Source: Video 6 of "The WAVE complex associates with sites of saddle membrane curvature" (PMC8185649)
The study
The authors ask how regulators of actin assembly are arranged at the plasma membrane and how this relates to cell shape. They use super-resolution microscopy, mainly in neutrophil-like differentiated HL60 (dHL60) human cells. One protein studied is IRSp53, which has an I-BAR domain that senses negative membrane curvature and an SH3 domain that binds the WAVE complex, an activator of actin nucleation.

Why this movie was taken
It shows dHL60 cells expressing a high level of IRSp53-EGFP, with no actin inhibitor, so the actin cytoskeleton is intact. The cells are plated on fibronectin and continually exposed to chemoattractant (10 nM fMLP). Single panel, one channel in greyscale: brighter means more IRSp53-EGFP. Imaging is TIRF-SIM, which shows only the region near the coverslip at about twice normal TIRF resolution. One frame every 5 s; the printed clock (min:s) runs from 00:00 to 08:05. Scale bar 5 µm. More than one cell is in view, differing in brightness.

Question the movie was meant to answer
Where is IRSp53-EGFP found in highly expressing cells with intact actin, what shapes does its signal take, and how do they change over time?

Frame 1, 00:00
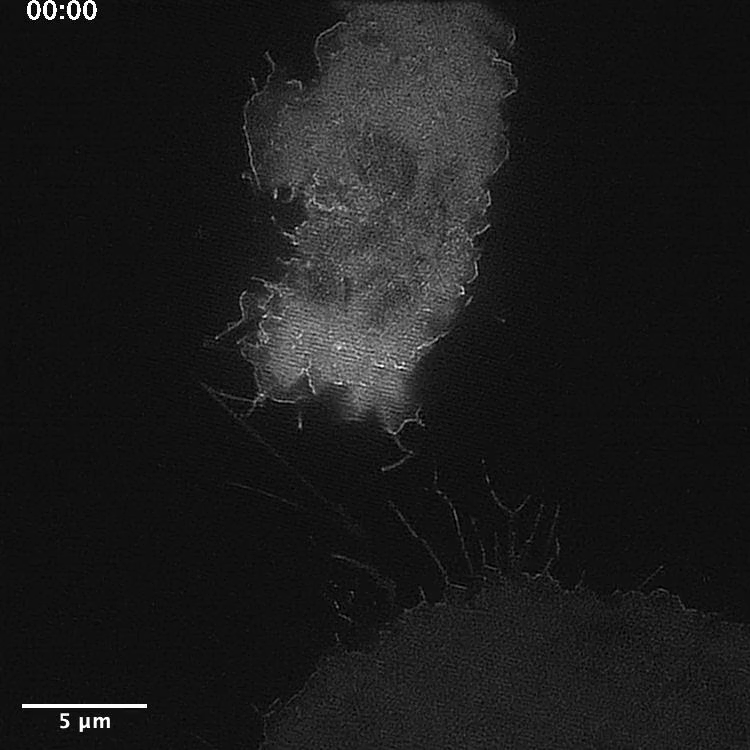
Two neutrophil-like cells, migratory leukocytes, are stuck to fibronectin, and uniform fMLP keeps their receptors signalling to Rac and hence to the WAVE complex, which drives Arp2/3 to build branched actin at protruding edges. IRSp53 could link membrane shape to that machinery: its I-BAR domain prefers membrane that bulges outward, as along a lamellipodial rim or inside a filopodium or retraction fibre, while its SH3 domain binds WAVE. The movie asks where an excess of IRSp53 goes when actin is free to push and pull.

Already IRSp53 is distributed unevenly. A diffuse pool fills both cell footprints, probably cytosolic plus flat-membrane protein, while sharper signal traces stretches of the ruffled margin and fine processes beyond it. The brighter cell, presumably the higher expresser, carries short, kinked and branched processes, with some bright spots and short segments within its footprint. The dimmer cell sends a fan of thin processes, up to about 4 µm long, toward its neighbour. Fainter strands and fragments lie between them, perhaps retraction fibres or parts of tubes outside the TIRF layer.

A narrow tube also packs much membrane into little width, so without a membrane marker brightness alone does not prove curvature-driven enrichment. One frame cannot distinguish growing filopodia from fibres left by retraction.

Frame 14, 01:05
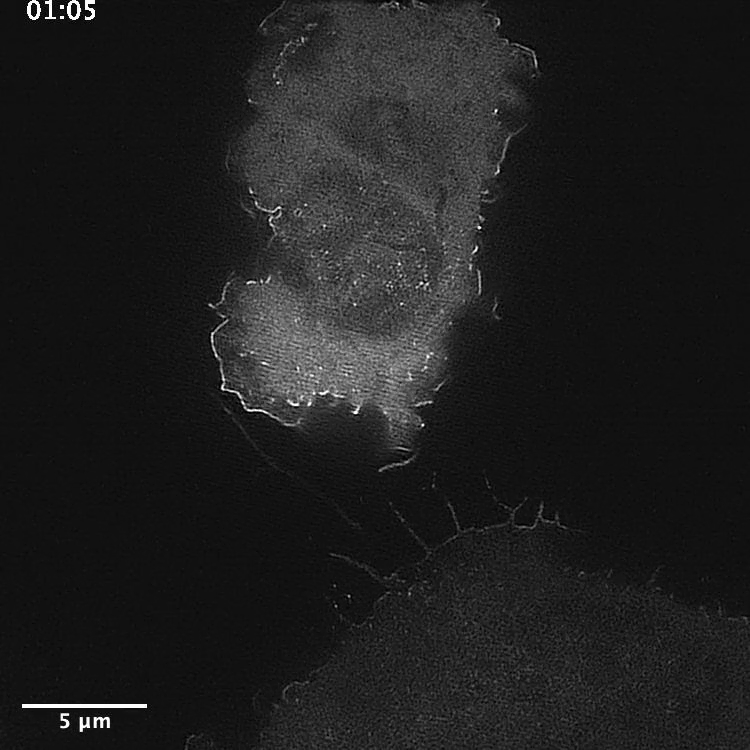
Both cells are extending lamellipodia, and IRSp53 marks their rims. At the end of the brighter cell nearest its neighbour, one flank spreads about 1 µm outward, absorbing kinked processes into a smoother, brighter rim. This fits Arp2/3-driven protrusion with IRSp53 enriched at the tip, perhaps through WAVE binding as well as curvature. Protrusion is local and brief: on the opposite flank, a rimmed lobe swells by 20–30 s and disappears by 55 s, having retracted or lifted out of the TIRF layer.

The dimmer cell's margin advances roughly 2 µm along its fan of processes while several tips stay nearly fixed, so these shorten from their bases. That favours substrate-anchored retraction fibres over growing filopodia, with IRSp53 persisting on tubes left by an earlier edge.

IRSp53 puncta also gather beneath the middle of the brighter cell from about 45 s, where the diffuse signal is weaker. They could be small membrane deformations or clusters; one channel cannot tell.

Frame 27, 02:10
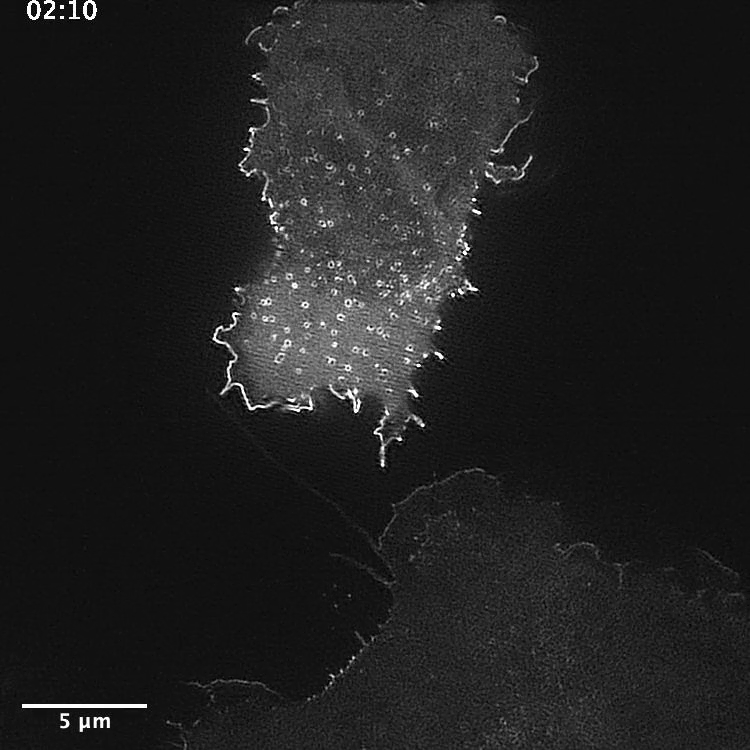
Beneath the brighter cell, IRSp53 is now assembling into rings. Through 01:25 the signal was mostly puncta under the mid-body; by 01:40 hollow rings have spread to both ends, and they brighten through 02:10. They measure only about 0.2 µm between opposite walls (0.3 µm outside), near the resolution limit, so their true size is uncertain. Small membrane deformations therefore become likelier than solid clusters. IRSp53 probably encircles inward pits or their necks, whose rims curve two ways at once; in this study's latrunculin-treated cells, WAVE rings sit at such necks, but no membrane marker confirms it here. Because the actin is intact, these rings do not require its depolymerisation.

The same cell has stopped spreading. Its smooth rim becomes brighter and angular, sagging inward between fixed points, while the opposite flank draws in and leaves short spikes, as if contraction pulls membrane away from adhesions.

The dimmer cell instead pushes a smooth-rimmed lobe about 2.5 µm toward its neighbour, absorbing much of its fan. Behind that front it gathers short, curled IRSp53 segments and faint puncta but no clear rings, so rings may need high IRSp53 or a different cell state.

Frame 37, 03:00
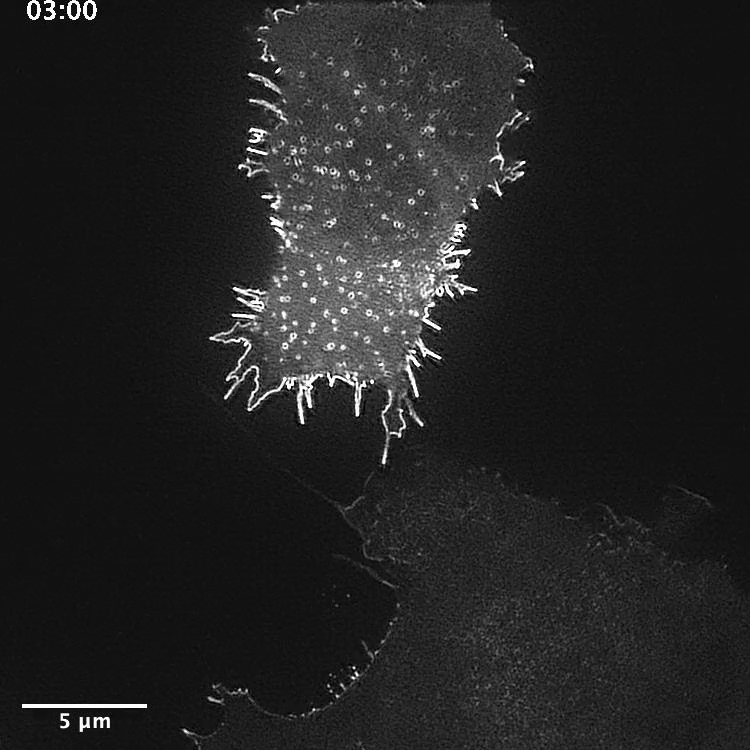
The brighter cell is now retracting around much of its perimeter, and IRSp53 stays on the tubes it leaves behind. From about 02:25 its end nearest the neighbour draws in by roughly 1 µm, while the corners of the old rim and several process tips hold their positions. The scalloped edge is thus pulled out into straight spikes, which lengthen mainly from their bases. This makes most of them retraction fibres, probably held by adhesions to fibronectin as actomyosin contracts, though neither is labelled. Some wider remnants show two bright walls, placing IRSp53 along membrane sides as well as at tips.

Many rings outlast the switch from spreading to retraction, several holding position since 01:45, so they are not simply protrusion sites. Toward the far end they become clearer, but near the retracting end many fill into solid spots from about 02:40, as if the pits narrow or tilt there.

The dimmer cell keeps protruding: its lobe advances another 1-2 µm until about 02:50, when its rim reaches the tip of the brighter cell's longest spike. The continuous IRSp53 rim is then lost over most of the lobe by 02:55, so protrusion there has probably stalled, or the edge has lifted; contact is a possible trigger. Fine puncta become more apparent in its interior, still without clear rings.

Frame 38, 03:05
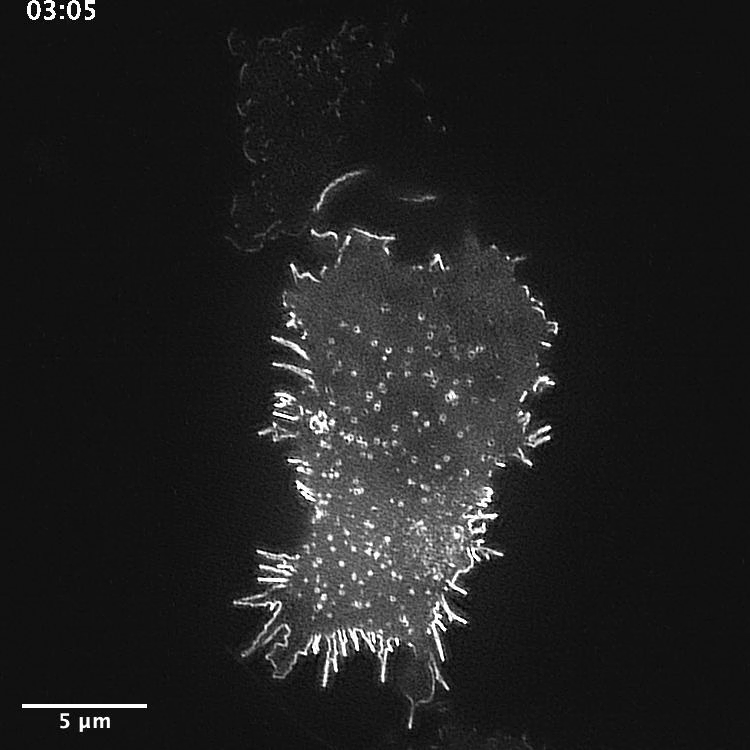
The brighter cell has not migrated: both cells and the fixed spikes shift together by about 10 µm, so the field was repositioned, bringing its far end into view. At that end IRSp53 lines short, angular stretches of rim, so enrichment is not confined to the side facing the neighbour. Some 2-3 µm beyond, across a dark gap, lie a detached bright arc and a shorter line. They could be the tip of a protrusion arching above the evanescent field, or membrane left behind.

Farther out lies a dim patch of IRSp53-lined curls and fragments. This could be membrane the cell left as it withdrew, or a fainter third cell; its history was out of view.

At the near end, more short spikes now line the edge between longer ones whose tips hold position, consistent with continuing retraction between attachments. Beside them, diffuse IRSp53 refills one small remnant, probably a local re-protrusion or re-contact with the coverslip.

Many rings keep their relative positions across the move, while most near-end ones now look filled, continuing the earlier trend. A rosette about 0.8 µm wide newly brightens by one flank, perhaps ring clustering. The pattern changes more across this step than over other 5 s steps, so a refocus or pause during the move may exaggerate what looks new.

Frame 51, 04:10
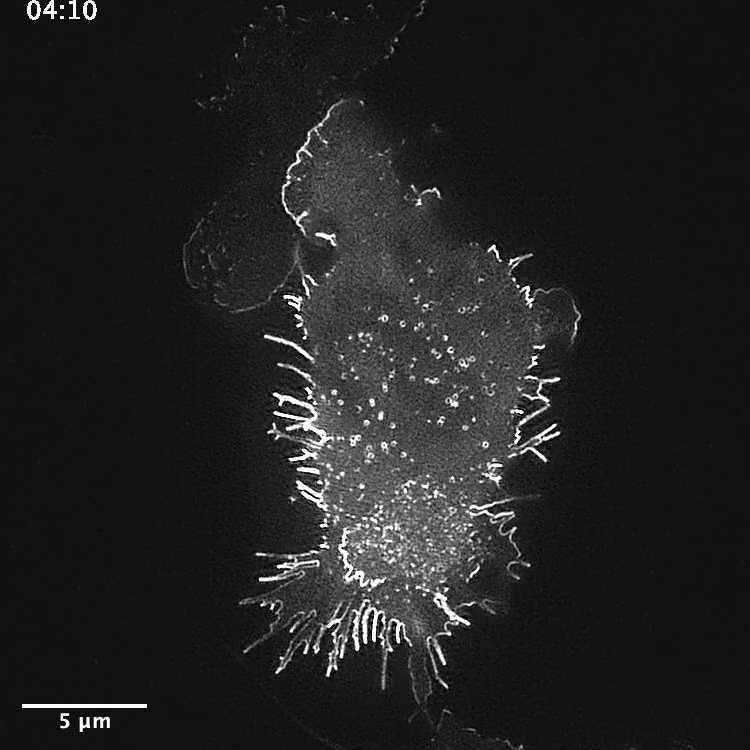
The brighter cell is now polarising: it protrudes at the far end while its near end contracts. IRSp53 first outlines an arc beyond the old far margin; diffuse signal then fills the dark gap behind it by 03:50, and the lobe reaches about 5 µm past that margin. The protrusion probably touched down tip-first. Its rim is brightest along the side facing the dim patch, and this fresh membrane has no clear rings, so rings are not simply a mark of new protrusion.

At the near end, a dimming margin is drawn into longer fibres with anchored tips. Fine puncta spread from one flank and largely replace the rings there, while mid-body rings persist. From 03:40 a jagged IRSp53 crescent forms around the puncta and moves outward; it could be buckled surplus membrane at a forming rear. Two thin-rimmed, possibly bleb-like lobes also balloon from one flank, so protrusion is not confined to the far end. The one near the rear breaks into wavy remnants by 04:10; the other, at the shoulder, grows from a small loop at 03:30 to about 2 µm by 04:10, its rim already opening on one side.

The far dim patch is better read as a third, living cell, since it pushes out a rounded lobe.

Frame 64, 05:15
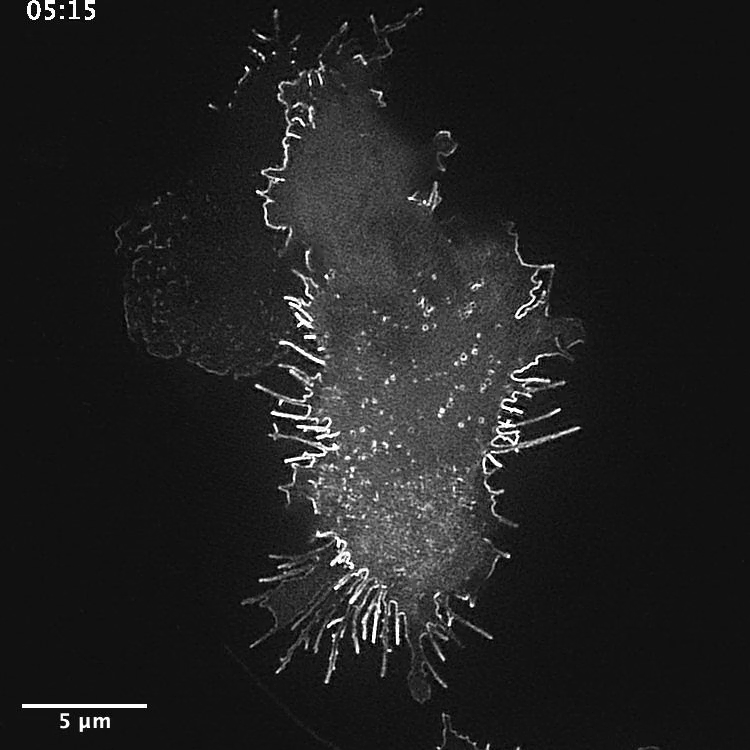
The brighter cell keeps its polarity, but its protrusion now falters. The far lobe widens and its tip advances 1-2 µm, then its IRSp53 rim turns from an arc into a stepped line by 05:15. The ballooned shoulder lobe empties first: by 04:25 only a detached outer rim and a blurred strand remain, and the rim is gone by 04:35, having collapsed or lifted. A neighbouring stretch of shoulder then repeats the far lobe's course: its smooth rim bulges by 04:55-05:05, then kinks. The stepped rims suggest waning, uneven push, with the edge held at fixed points. The far lobe still lacks rings.

At the near end, the jagged crescent moves outward and joins the fibre bases by about 04:40, supporting its reading as a forming rear. Fibre tips beyond it stay put. On one flank, the edge draws inward into tight IRSp53-lined folds; one spike tip there extends almost 1 µm, so it may be a growing filopodium or a straightening fibre.

Clear rings become sparser as finer puncta spread from the rear, perhaps through disassembly or a change in membrane height.

The third cell's lobe advances over 2 µm, with puncta and curls but no clear rings.

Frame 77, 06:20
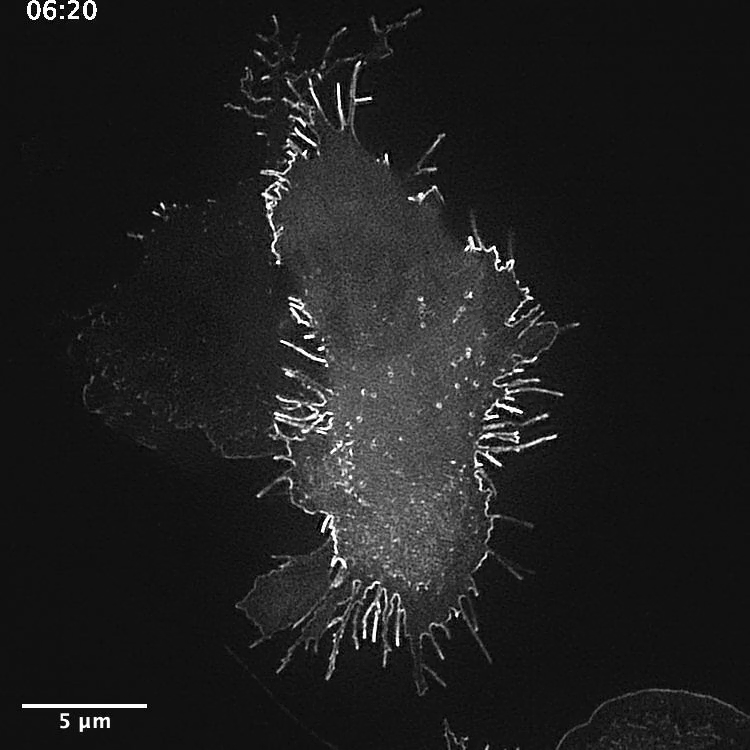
The brighter cell has lost its leading edge. Its far lobe withdraws about 2 µm, mostly after 05:35, drawing a kinked rim into straight IRSp53-lined spikes that lengthen from their bases. The shoulder sags, folds and pulls in about 1 µm, leaving short spikes. As the near end barely moves, the earlier polarity was transient, and this is retraction without net migration, probably contraction outpacing actin assembly.

Protrusion continues elsewhere: a blurred bulge on the rear flank settles into a thin-rimmed edge by 06:20, and the diffuse sheet between near-end fibres widens, probably membrane re-spreading along anchored tubes.

Clear rings keep thinning out in the mid-body, though some hold position for tens of seconds. Rear puncta also decline, except near the bulging flank. Dispersal or membrane lifting could explain this.

The third cell advances roughly 3 µm alongside, leaving spots behind. Another cell, probably the original neighbour, enters view with a broad, smooth IRSp53-marked rim, contrasting with the angular, spiky edge of the retracting cell.

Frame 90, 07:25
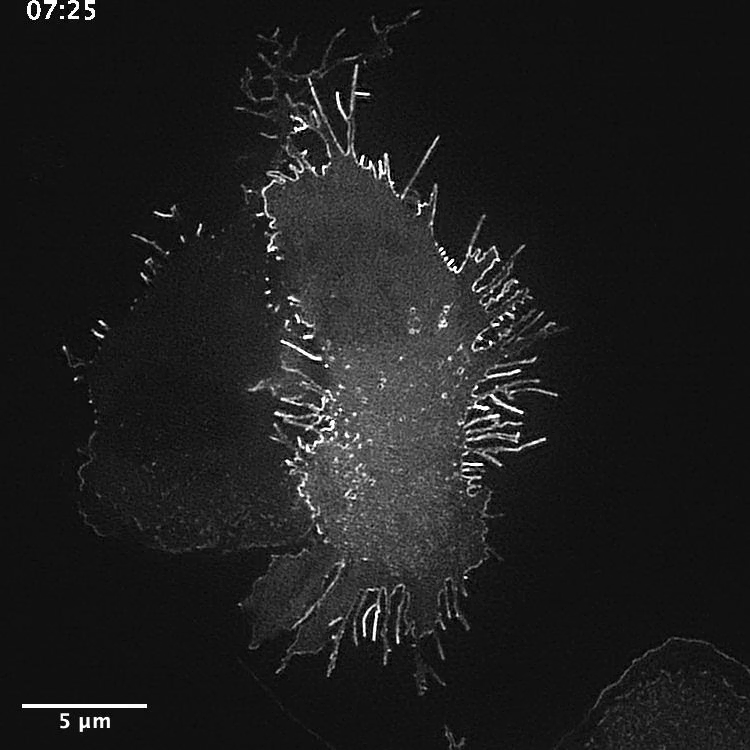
The brighter cell keeps contracting, and IRSp53 lines the membrane it leaves behind. Its far margin withdraws another 1 µm, and its shoulder recedes about 2 µm into a comb of spikes whose tips mostly hold position. The rear-flank bulge does not last: the third cell's front meets it from about 06:55, its thin rim crumples from 07:05 and by 07:25 is a jagged IRSp53 line. Contact could therefore contribute, but contraction alone would suffice. Farther along the same flank, a pointed sheet of IRSp53-containing membrane pushes out past the held fibres from about 07:15. At the near end, diffuse IRSp53 closes the gaps between the remnant and the cell body, supporting re-spreading along held fibres.

Mid-body rings thin further, but two clusters persist, one drifting inward as the shoulder retracts. Puncta beside the bulge are conspicuous around 06:30, then lose contrast as it collapses, a few remaining ring-like.

The third cell is now clearly polarised: its front advances almost 4 µm with a thin, weak rim, while its opposite margin leaves short, brighter spikes. The presumed original neighbour advances about 2 µm behind a continuous rim before pausing near 07:15, so protrusion remains possible while its brighter companion retracts.

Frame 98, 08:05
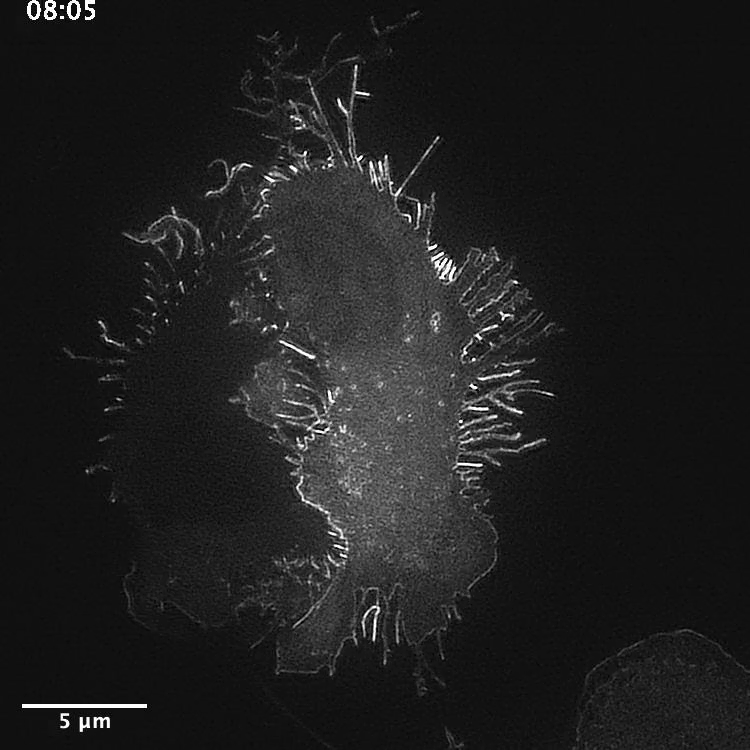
The brighter cell is shifting protrusion toward its near end while contraction elsewhere slows. There, IRSp53-containing membrane fills gaps between fibres and advances about 1 µm behind a straight rim, and the adjacent jagged edge becomes a smooth, rimmed bulge. The far end and shoulder now draw back by less than 0.5 µm, their combs of IRSp53-lined spikes still held.

The third cell's front moves another 3 µm or so, about 4 µm/min, as its trailing margin leaves longer, curling tubes. The brighter cell's facing flank indents by about 1 µm into a row of short spikes, and one side of its near-end lobe withdraws, leaving a mesh of tubes. Pushing by the third cell now seems more plausible, though contraction could still suffice. Farther along that flank, the pointed sheet widens from 07:30 and wraps the held fibres, probably membrane re-spreading. The presumed original neighbour pauses until about 07:50, then advances again.

Rear puncta fade into haze, while one ring cluster near the shoulder persists. Loss of deformations or membrane lifting could explain the fading, and the last frame is slightly softer.

Overall, with actin intact, IRSp53 marks protruding rims, tubes left by retraction and, in this brighter cell, long-lived rings.

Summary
Uniform fMLP keeps these neutrophil-like cells pushing and pulling at their edges. From other work, actin assembly through WAVE and Arp2/3 drives protrusion and actomyosin drives retraction; neither is labelled here. IRSp53 can read membrane shape (PMC4634128) and bind WAVE, and it marks membrane in both phases. Until about 01:05 the brighter cell spreads locally behind IRSp53-lined rims. Puncta gather beneath it from 00:45, and hollow rings appear by 01:40, spreading and brightening to 02:10. Its edges then retract, leaving IRSp53 on tubes with mostly fixed tips. By 04:10 it has polarised, with a far lobe protruding, a jagged crescent forming at the near end and short-lived, perhaps bleb-like lobes ballooning from one flank. The far lobe falters by 05:15 and withdraws by 06:20, so little net migration results. Rings thin out meanwhile. By 08:05 protrusion has moved to the near end, while a dimmer third cell has crawled along one flank and the presumed original neighbour, back in view from about 05:25, shows a smooth rim.

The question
The movie partly answers it. In the bright cell, IRSp53-EGFP lies diffusely beneath the cell, along protruding rims, on retraction tubes, and in puncta and rings about 0.2 µm between walls (0.3 µm outside). Rings are clearest at 02:10 and 04:10, the protruding arc at 04:10, and spikes at 06:20 and 08:05. Rims become angular and then spiky as edges retract. Most rings emerge within about 30 s after 01:25; roughly a third of those traced from 01:45 hold position for over a minute, many near the retracting end fill into spots from 02:40, and clear rings are sparse by 05:15. Rings therefore occur with intact actin. One bright cell cannot show that high expression causes them, and without membrane and WAVE markers, curvature preference and partnership remain inferred.

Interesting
1. Rings appear across the bright cell almost together, from about 01:25 to 02:10, just after spreading stops, yet the fresh lobe at 04:10 lacks them. In another movie of the study, WAVE forms similar rings and the rim turns jagged after latrunculin. So rings might form where actin push wanes, or need time, adhesion or a tension drop. The timing is clear; the cause is a guess. Test: image IRSp53 with actin, a membrane-tension probe and an adhesion marker, and change tension osmotically.

2. IRSp53 stands out about five times more strongly on the third cell's trailing spikes than on its advancing rim (07:50-08:05). In the study's two-marker movie, WAVE concentrates at the front while IRSp53 also lights retraction tubes, so IRSp53 may persist on tubes without WAVE; narrow tubes may also simply hold more membrane per pixel. I am fairly sure of the difference, not of its cause. Test: take the ratio to a membrane marker, and use FRAP on tubes and rims.

3. Membrane re-spreads between held fibres from 06:20 to 08:05, at the near end and, from 07:15, along the flank facing the third cell, so retraction fibres may guide the next protrusion. I am fairly sure of the re-spreading, less of guidance. Test: label actin and integrins, cut fibres by laser, and see whether refilling fails.

